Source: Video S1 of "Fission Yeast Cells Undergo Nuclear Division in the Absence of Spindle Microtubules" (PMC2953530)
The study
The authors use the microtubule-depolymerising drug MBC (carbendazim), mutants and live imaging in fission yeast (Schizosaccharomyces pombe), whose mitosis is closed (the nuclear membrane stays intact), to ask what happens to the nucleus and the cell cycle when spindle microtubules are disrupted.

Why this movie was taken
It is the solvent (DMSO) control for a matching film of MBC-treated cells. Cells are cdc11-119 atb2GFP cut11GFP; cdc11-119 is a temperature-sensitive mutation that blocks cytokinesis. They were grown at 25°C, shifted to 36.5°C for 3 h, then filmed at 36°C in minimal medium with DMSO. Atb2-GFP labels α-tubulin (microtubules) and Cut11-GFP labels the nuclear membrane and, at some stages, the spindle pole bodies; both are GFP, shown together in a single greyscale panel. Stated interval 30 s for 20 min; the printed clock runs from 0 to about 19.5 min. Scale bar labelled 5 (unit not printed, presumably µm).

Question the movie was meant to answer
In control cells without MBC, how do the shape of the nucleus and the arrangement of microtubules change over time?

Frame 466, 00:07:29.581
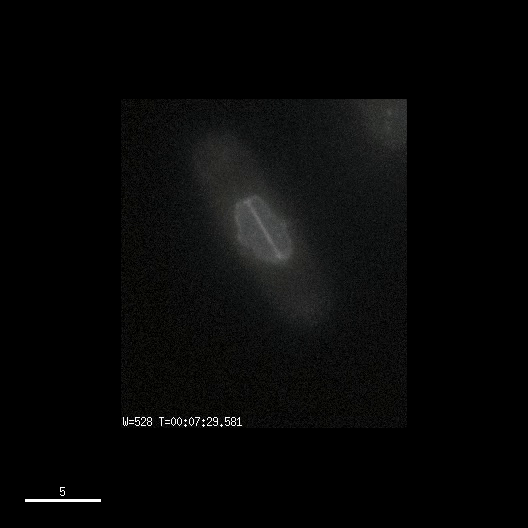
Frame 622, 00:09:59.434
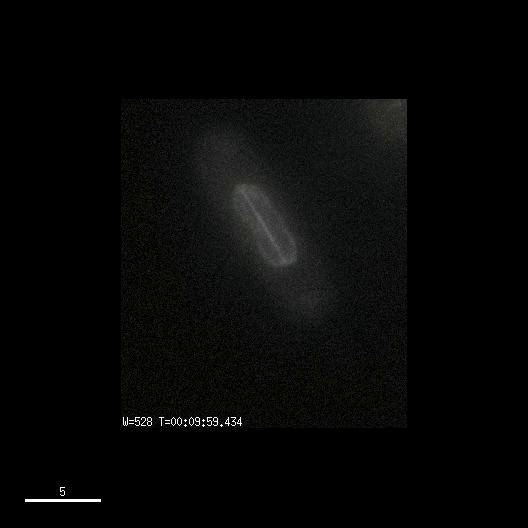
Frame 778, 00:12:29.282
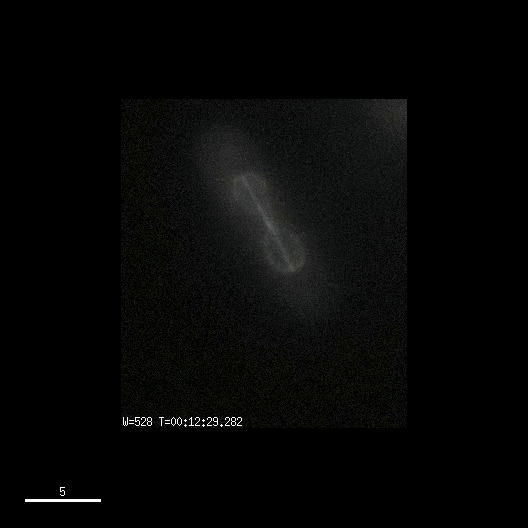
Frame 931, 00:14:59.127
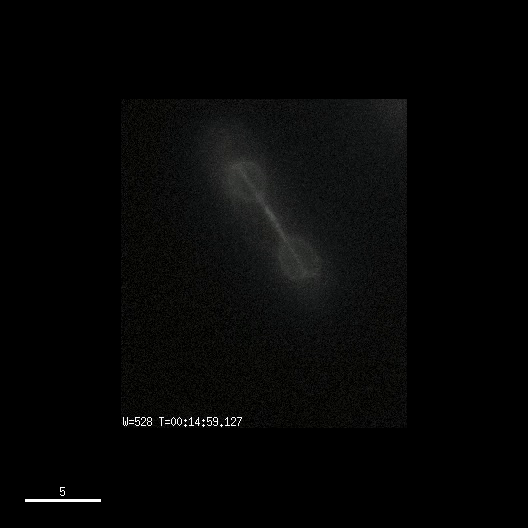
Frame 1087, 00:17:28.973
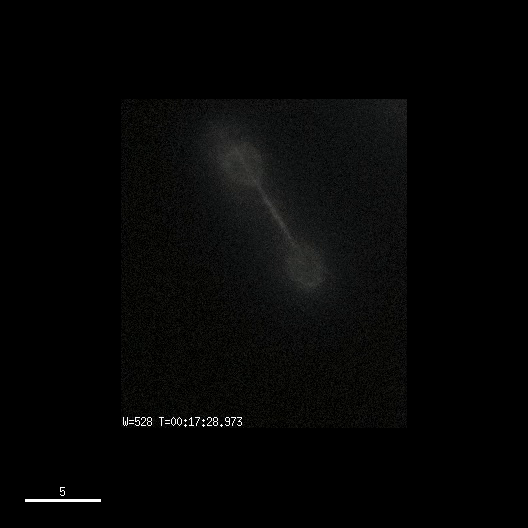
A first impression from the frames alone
Waist forms abruptly when the capsule is roughly as long as its own circumference. Seen: the spindle lengthens steadily, but the nucleus remains a capsule until about 11 min and is a dumbbell by 12.5 min. By rough estimate the capsule at 11 min is about 6.8 µm long and 2.2 µm wide, so its circumference is about 6.9 µm. Established physics: a cylinder under surface tension becomes unstable to pinching at about this ratio. Inference: waisting could be a shape instability triggered by length, rather than a separate constriction signal. Segregated chromatin leaving the middle, or local membrane remodelling at the midzone, could give the same timing. One cell cannot separate these, and the match may be coincidence.

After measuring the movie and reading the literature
Nuclear waist grows gradually as the nucleus lengthens
In the one dividing fission yeast cell filmed (1 of 1), the nucleus stretches into a capsule and narrows in the middle when it is roughly as long as its own circumference, but the narrowing starts earlier and more gradually than first described, and its cause was not tested.

Untested first: this is one nucleus in one division (1 of 1), with no chromatin label and no manipulation. The cause of the waist cannot be decided from it, and no other movie of the paper that I opened (0 of 5) shows a spindle-driven division to repeat it.

What is seen is that the nucleus becomes a capsule as the spindle lengthens and then narrows in the middle. I straightened each of the 40 distinct time points and measured width along the axis. There is no central waist at 9.0 min. It is probable at 9.5-10 min and secure at 10.5 min, at 0.925 of the smaller lobe (noise SD 0.017; synthetic straight capsules read at least 0.994). It reaches 0.89 at 11 min, 0.80 at 12 and 0.47 at 13. The first reader's "abruptly" is therefore wrong, though the narrowing accelerates. The reader's size is about right: 7.0 by 2.4 µm at 11 min. Length over circumference is 0.79-0.88 at onset, perhaps 0.8-1.0 after calibration with an assumed blur, so the numerical match holds loosely.

The meaning is weak. Equal-volume capsules match the area of two spheres at a ratio of 1.19, and capsules as long as two touching spheres have about 0.72. A waist somewhere near a ratio of 1 is expected from ordinary reshaping too. Estimated volume is flat from 9.5 to 11.5 min while area rises, which fits; but volume then rises to 34.4 µm³ at 13 min, and the waist starts below 1.19, so simple constant-volume area matching does not explain the onset either. Exponential growth fits no better than a quadratic.

In Video S2, without spindle microtubules, a sustained waist of similar depth appears from frame 397 at 0.68-0.74. That argues against one universal ratio, but the nucleus there is ruffled, its division is actin-dependent, and it was segmented differently. S6 looks beaded at the end by eye, which would favour an instability, but could not be measured. Midzone signal is slightly below the upper lobe at onset but not below the lower one by more than about 2%, so local remodelling is neither shown nor excluded.

The source paper states the dumbbell and shows this film at 9, 11 and 13 min in Fig. 3E; Fig. 7 sketches it. The shape sequence and a tension-and-bending framework were published in 2007 (PMC1993828). What remains new is one cell's waist timing; no onset law is claimed.

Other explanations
1. Length-triggered tension (Rayleigh-Plateau-like) instability as a distinct trigger, about 15%. For: raw onset 0.8-0.9, about 0.8-1.0 after calibration; accelerating depth; S6 looks beaded in its last frames by eye, unmeasured. Against: quadratic growth fits as well; gradual start; a short capped vesicle holding a spindle is not a long cylinder; in S2 similar waist depth (0.72-0.84, frames 397-409) comes at 0.66-0.74, against 1.07 in S1 at 0.80. Caveat: S2 is ruffled, spindle-free, actin-dependent, n = 1, and segmented differently.
2. Chromatin clears the middle first, about 12%. Untested: no chromatin label. 
3. Local midzone membrane or pore remodelling, about 10%. Midzone off-spindle signal divided by the upper lobe is 0.94 at 9.0 min, 0.89 at 9.5 and 10, 0.96, 0.91, 0.97 at 10.5-11.5, and 0.89 at 12; against the lower lobe it is 0.98-1.06. Small upper-lobe deficits at waist onset go with this rival, but they are inconsistent between lobes and times. Known midregion pore dismantling comes toward the end of mitosis (PMC11148042).
4. Focus, bleaching or blur artefact, about 3%. Bleaching and late defocus are real, but the waist survives threshold, noise and synthetic checks from 10.5 min.

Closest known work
Nearest opened: PMC1993828 (passages). Same: oval-peanut-dumbbell sequence as the spindle elongates, vesicle mechanics with tension and bending, 26% area rise in early anaphase B. Different: its worked model concerns interphase microtubule bundles and tethers; no length-to-circumference criterion for waisting in the passages read. What is left as new is only a waist-timing measurement in one cell.
PMC4728079 (passages): 33% mitotic area growth in S. pombe; no waist criterion seen.
PMC4813296 (passages): blocked membrane synthesis impairs nuclear elongation and buckles spindles.
PMC12871194 (preprint, passages): envelope tension alters the spindle.
PMC11148042 (passages): midregion pore disassembly and local envelope breakdown.
PMC4102450 (passages): budding-yeast dumbbell geometry and diffusion barriers.
PMC3603444 (passages): review of mitotic mechanisms, no relevant criterion seen.
Not opened: PMC2953529, PMC11617631. Yam et al. 2011 (cited in PMC4728079) was not found, so a criterion there cannot be excluded.

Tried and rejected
Membrane-ridge peaks as an independent width measure: too few resolved at the waist, so one width method only. Scale of 20 px/µm: wrong, corrected. Length at 12.5 min in a check included detached background; after a contiguity rule lengths from 12.5 min still jump, so none is used. One synthetic case (6.0 x 1.9, waist 0.7) failed to measure and one equal-area solution (V = 15) gave an error. S6 and late S2 segmentation in a check measured the crop or cell; S6 dropped, S2 redone. In S2 earlier transient dips (0.80-0.82 at 0.55-0.57, frames 253-277, 50% threshold) vanish by frame 313 and reflect ruffling; frame 373 (0.78-0.89 at 0.67-0.71) partly recovers at 385. Nine literature searches were used; all 40 calls are spent.

